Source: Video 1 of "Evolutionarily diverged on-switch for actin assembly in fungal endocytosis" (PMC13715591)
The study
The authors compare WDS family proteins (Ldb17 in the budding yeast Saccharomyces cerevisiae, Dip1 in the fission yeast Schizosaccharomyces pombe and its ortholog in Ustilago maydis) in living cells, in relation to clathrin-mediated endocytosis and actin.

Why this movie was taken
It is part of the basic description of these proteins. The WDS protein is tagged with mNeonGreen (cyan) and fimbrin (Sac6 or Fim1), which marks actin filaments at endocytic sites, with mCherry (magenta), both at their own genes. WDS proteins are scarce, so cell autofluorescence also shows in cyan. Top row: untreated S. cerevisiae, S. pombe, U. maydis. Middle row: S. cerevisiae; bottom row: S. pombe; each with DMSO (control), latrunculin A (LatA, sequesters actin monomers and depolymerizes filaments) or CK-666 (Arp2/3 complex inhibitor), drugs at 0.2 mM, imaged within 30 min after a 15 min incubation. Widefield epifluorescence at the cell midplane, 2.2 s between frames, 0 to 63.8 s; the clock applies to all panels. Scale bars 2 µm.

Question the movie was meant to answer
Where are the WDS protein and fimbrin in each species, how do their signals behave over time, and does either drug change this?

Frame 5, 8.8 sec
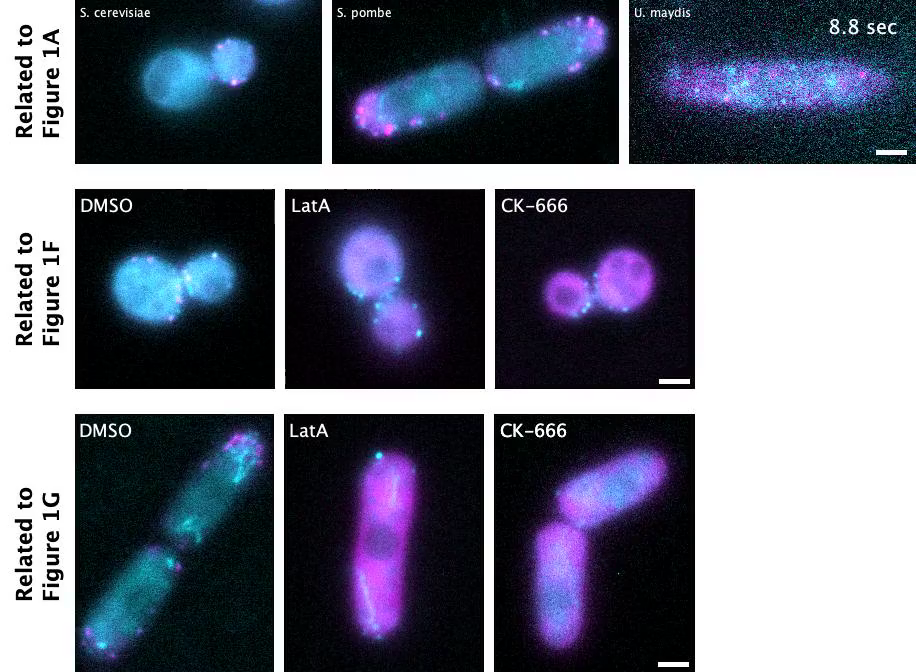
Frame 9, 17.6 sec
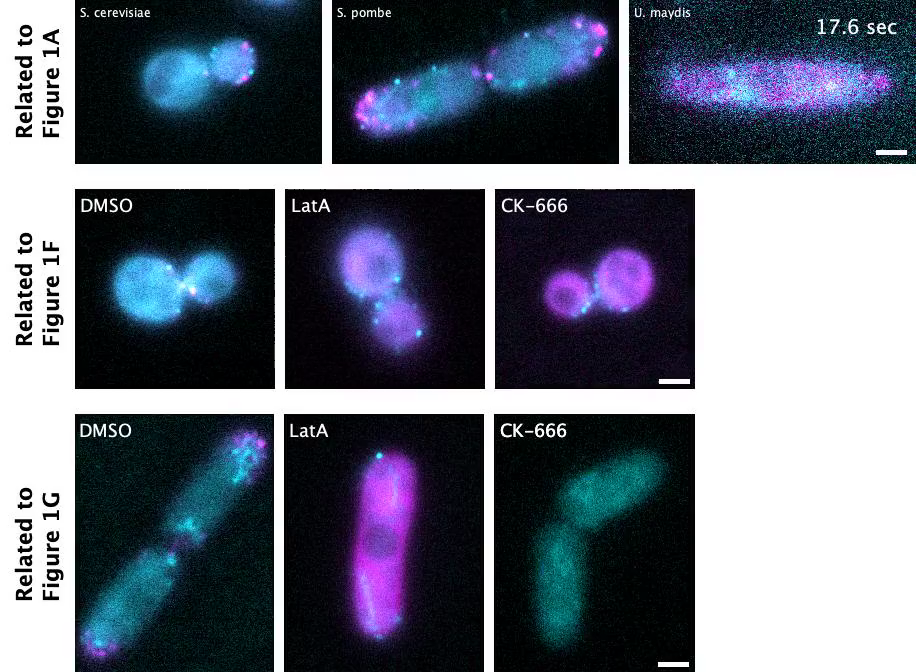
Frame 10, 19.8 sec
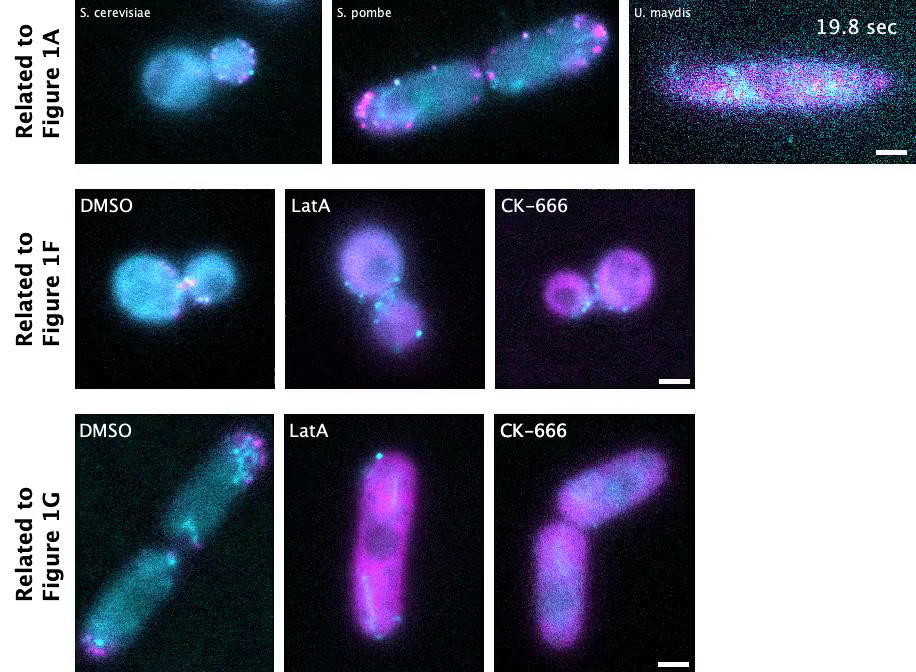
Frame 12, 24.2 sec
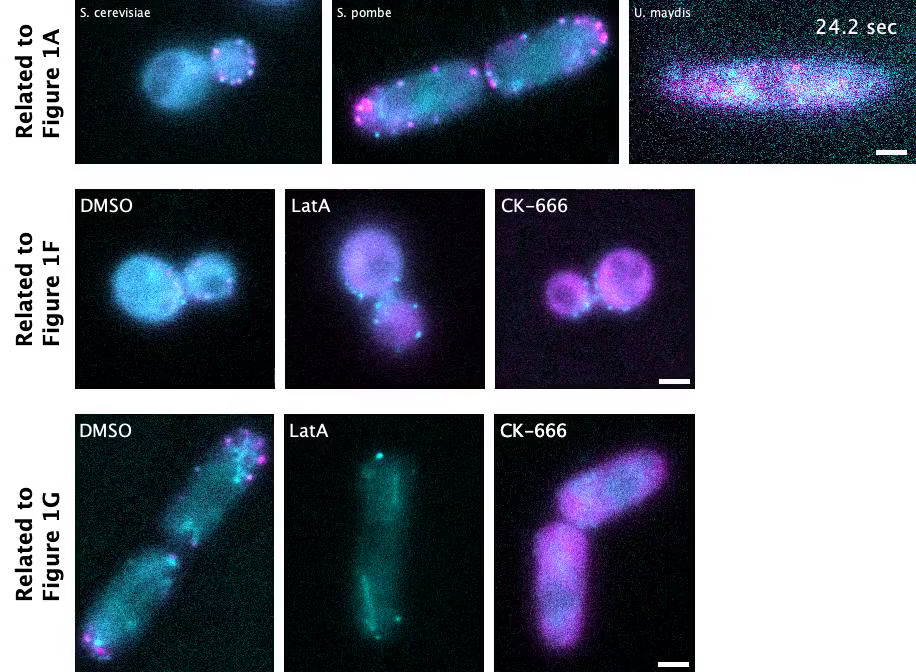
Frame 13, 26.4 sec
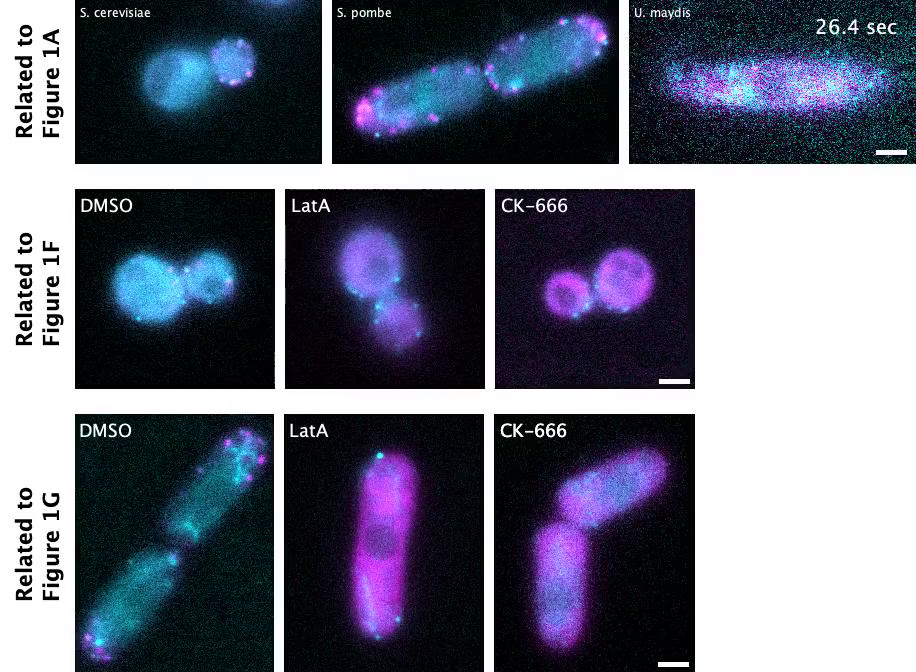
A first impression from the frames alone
Dip1 may lose its cortical spots under CK-666, unlike Dip1 in LatA and Ldb17 in CK-666. Seen: from about 4 to 37 s the CK-666 S. pombe signal is diffuse, without obscuring strands, and no clear Dip1 tip spots stand out. The fimbrin dropout at frame 9 exposes the Dip1 channel alone and still shows no obvious spots, whereas the equivalent LatA dropout at frame 12 shows sharp Dip1 spots at both ends. In CK-666-treated budding yeast, Ldb17 spots persist beside the neck. Established: CK-666 binds Arp2/3 and blocks its active conformation, and Dip1 binds and activates Arp2/3. Inference: Dip1 retention at the cortex may need a competent Arp2/3 complex while Ldb17 has another anchor. The notes called this condition unresolved, but this window is fairly clean. High diffuse background, a different focal plane or display scaling could still hide weak spots.

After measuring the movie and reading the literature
Dip1 spots are weaker under CK-666
In the one CK-666-treated pair of fission yeast cells shown, the Arp2/3 activator Dip1 forms only faint, brief surface spots, while the one LatA panel has three bright lasting ones; the paper already says that Dip1 recruitment is weaker under CK-666.

Dip1 in fission yeast and Ldb17 in budding yeast help start actin assembly at endocytic sites through the Arp2/3 complex. The first reader saw no clear Dip1 spots in CK-666-treated fission yeast, although Dip1 spots remain in LatA and Ldb17 spots remain in CK-666.

What cannot be tested comes first. The movie has one panel per condition, and the CK-666 fission yeast panel is one pair of cells. There are no untagged controls, z-stacks or mutants, and the other movie has no drug-treated or WDS-tagged cells.

Within those panels the contrast is there. Over frames 3-18 the LatA panel has three strong rim sites, 0.43 to 1.25 times the interior signal, in 12 to 16 of 16 frames. CK-666 budding yeast has three, in 9 to 16 frames. The CK-666 fission yeast pair has none: one faint site in four frames, the rest in one to three. The gap remains without dividing by interior brightness: top peak to noise 29.9 in LatA, 9.2 in CK-666 budding yeast and 4.9 in CK-666 fission yeast. Some faint single-frame spots are probably real, since inverted-contrast images give a quarter as many hits, and examples are visible. 'Weaker and briefer in this pair' stands; 'lost' does not.

Three results speak against a strong reading. Artificial sharp spots of 0.3 times or more were always found, but doubling their width at constant light cut recovery to 48% for 0.64 times and 12% for 0.43 times; only the brightest LatA kind was still always found. DMSO peaks lie nearer to CK-666 than to LatA, so LatA may be building Dip1 up. And averaging over time found no lasting CK-666 spot beyond false positives, whereas the authors describe persistent patches, so this panel may not be representative or well focused. Edge sharpness in the fimbrin channel is similar in the two panels, which argues against gross defocus only.

The source paper already makes the comparison: Dip1 recruitment, unlike Ldb17, is weaker in CK-666 than in LatA, which the authors take as an added sensitivity to Arp2/3 function. I met this before measuring. Fig. 1G itself could not be opened.

I put 60% on a real partial reduction of Dip1 in this pair and 30% on focus or masking as the main cause. Retention of Dip1 by a competent Arp2/3 complex, and a separate anchor for Ldb17, are inference. The finding is right in direction, overstated as loss, and already in print.

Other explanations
1. Focus or masking as the main cause in this panel (about 30%). For: the CK-666 interior is brighter (97 vs 67 grey levels, frame 9), slow image change through the movie and strands from frame 20, defocus hides weaker spots. Against: fimbrin-channel edge sharpness in frames 3-18 is 0.063-0.069 in CK-666 and 0.063-0.066 in LatA, dropout frames aside; a 1.25x spot survives two-fold blur at 100%. Edge sharpness is only a rough proxy for spot focus and was measured in red, not green.
2. LatA raises Dip1 above normal, rather than CK-666 lowering it (about 40% as a contributor, overlapping the best account). For: DMSO top peaks 0.35x against 1.22 LatA and 0.17 CK-666; raw peaks untreated 52, DMSO 33, LatA 91, CK-666 17. Against: autofluorescent strands contaminate the DMSO panel; blocking Arp2/3 should also prevent turnover; DMSO and untreated are still above CK-666.
3. Display scaling or bleach correction alone (about 5%). Rolling-ball and bleach correction were used, but within-panel ratios and peak-to-noise agree.
4. LatA tip spots are autofluorescent granules (5-10%). The rods are probably autofluorescence; the round spots fit the immotile flickering patches the authors describe. No untagged control.
5. Cell-to-cell variation: cannot be tested with one panel per condition.

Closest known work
Nearest: PMC13715591, the source paper (opened). Same cells, same comparison, same reading. What is left as new: only a measurement on this panel, and the remark that its remaining spots are brief and not persistent.
PMC9168731 (passages opened): Dip1 mutants at the Arp2/3-binding surface reduce patch initiation and stall Wsp1. Same interface; the passages read score Fim1 and Wsp1, not Dip1 localization under CK-666.
PMC7707826 (passages opened): weak Dip1-Arp2/3 binding; Dip1's N-terminal segment may localize it. No CK-666 test of Dip1 in the passages returned.
PMC11316031 (passages opened): CK-666 inhibits SPIN90-driven Arp2/3 activation in vitro; activity, not WDS localization, in what was read.
PMC12422587 (passages opened): Aspergillus Dip1; latrunculin passages only, none on CK-666.
Basu and Chang 2011 and Burston et al. 2009: cited by the source for actin-independent localization; not opened.

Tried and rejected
First detector counted panel edges and labels; replaced. A sudden refocus at frame 20, suggested by mean red falling 45 to 40, was not supported: no step in edge sharpness. Division by interior brightness as the source of the gap: not supported by raw peaks and peak-to-noise. 'LatA-sized spots could not have been missed', in my first draft, is withdrawn: it holds for sharp spots, but under two-fold blur only for the brightest. Time averaging to recover lasting faint spots gave 1 hit against 4 inverted hits in CK-666. The time average also gave 3 hits against 6 inverted in untreated cells, 2 against 3 in DMSO S. pombe and 0 against 1 in DMSO budding yeast, so it detects only lasting patches and is no measure of normal recruitment. Figure 1 could not be opened.

